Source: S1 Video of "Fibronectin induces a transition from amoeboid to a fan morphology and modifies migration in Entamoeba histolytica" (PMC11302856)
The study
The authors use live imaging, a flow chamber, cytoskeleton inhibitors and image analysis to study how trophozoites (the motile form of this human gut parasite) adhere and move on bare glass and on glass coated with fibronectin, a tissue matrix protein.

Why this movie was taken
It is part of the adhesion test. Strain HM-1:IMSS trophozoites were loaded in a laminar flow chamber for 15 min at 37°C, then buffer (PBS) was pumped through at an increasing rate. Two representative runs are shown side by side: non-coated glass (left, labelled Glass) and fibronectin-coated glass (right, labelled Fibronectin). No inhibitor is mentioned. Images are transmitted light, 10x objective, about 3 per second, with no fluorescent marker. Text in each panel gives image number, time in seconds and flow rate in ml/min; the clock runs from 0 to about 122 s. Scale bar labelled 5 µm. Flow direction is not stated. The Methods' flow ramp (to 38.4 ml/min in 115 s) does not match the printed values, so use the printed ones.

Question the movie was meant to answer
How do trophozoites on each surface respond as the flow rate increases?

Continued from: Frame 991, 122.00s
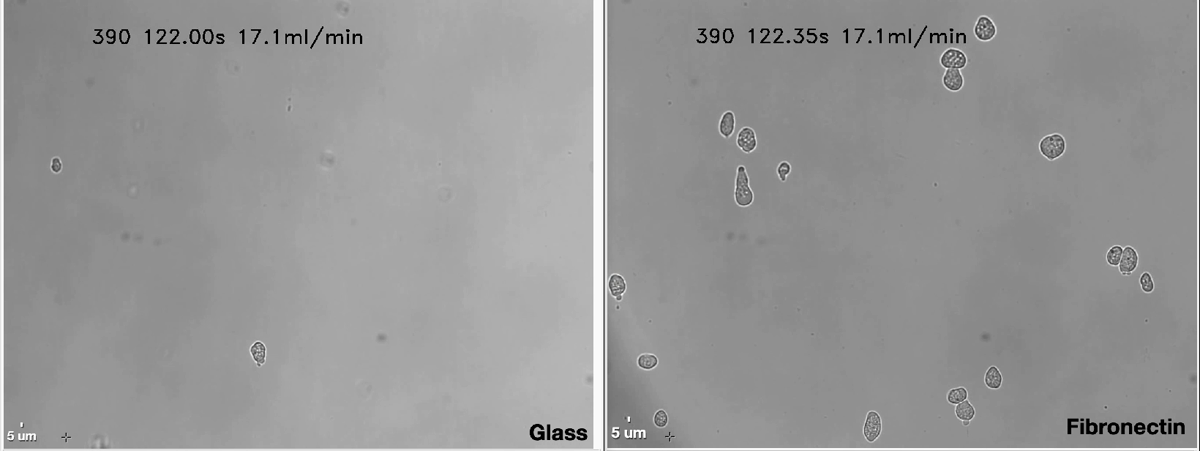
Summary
*Entamoeba* trophozoites stay attached while contacts beneath them balance the drag of the flow. Internal pressure and cortical contraction probably keep reshaping the rest of the cell. Until 12.5 s (1.9 ml/min), cells on both surfaces held and remodelled, with more pronounced lobes on glass. By 21.9 s (3.3 ml/min), glass had lost about a third of its roughly 90–100 cells, but fibronectin showed no clear loss. The cells that held on glass then calmed, changing outline less than half as much as before, while those on fibronectin changed little. Detachment on fibronectin began by 37.6 s and stayed modest for a time: at 56.3 s (8.4 ml/min) about 63 of 80 cells remained, against 35 on glass. From then on, fibronectin-bound cells crept slowly downstream while still attached, and by 90.7 s (13.5 ml/min) some were drawn into teardrops, probably held upstream while the body was pulled downstream. Loss there then became widespread. At 122 s (17.1 ml/min), about 18 cells remained on fibronectin and 2 on glass. Clumps often lost members singly, leaving partners anchored by their own contacts, and some survivors kept changing shape under load.

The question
As flow rises, trophozoites detach from both surfaces, but at much lower flow from bare glass. Half the glass population is gone at about 5.6–7.5 ml/min (37.6–50.1 s), against about 13.5–15.4 ml/min on fibronectin (90.7–103.2 s), roughly a twofold shift. The 21.9, 56.3 and 122.0 s frames show the divergence best. Fibronectin therefore strengthens resistance without making attachment permanent. The movie answers clearly for these two runs, but only partly in general: there is one run per surface, counts are approximate, clumps complicate them, and time rises with flow. It does not identify the receptor or the role of actin.

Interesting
1. Fibronectin-bound cells slip or creep downstream without releasing (from 56.3 s), and some taper upstream (75–122 s). Most tracked cells move the same way by about a tenth of a diameter in 19 s, upstream ends included, while fixed specks stay still. Contacts may break and re-form, although crawling could contribute. I am fairly sure of the movement and stretching, less of the mechanism. Interference reflection imaging during flow, then flow reversal, would test it.

2. One fibronectin-bound cell inflates three smooth downstream lobes in turn, about 13–16 s apart (84–122 s); each fills with granules within about 9 s, and the rear later follows. Several late survivors, including one on glass, also carry small downstream knobs. Drag may bias where blebs form, though early lobes pointed many ways and some knobs may be trailing tails. The cycle is clear in this one cell; a general bias is uncertain. Live membrane and actin markers during flow reversal, with and without myosin inhibition, could separate these.

3. Cells on the same surface fail at very different flows. Both glass survivors are small, but a large fibronectin cell also holds. Lower drag and variable contact probably both matter. The spread is clear, its cause is not. Measuring contact area, height and surface receptor before the ramp, in well-separated cells, would test this.

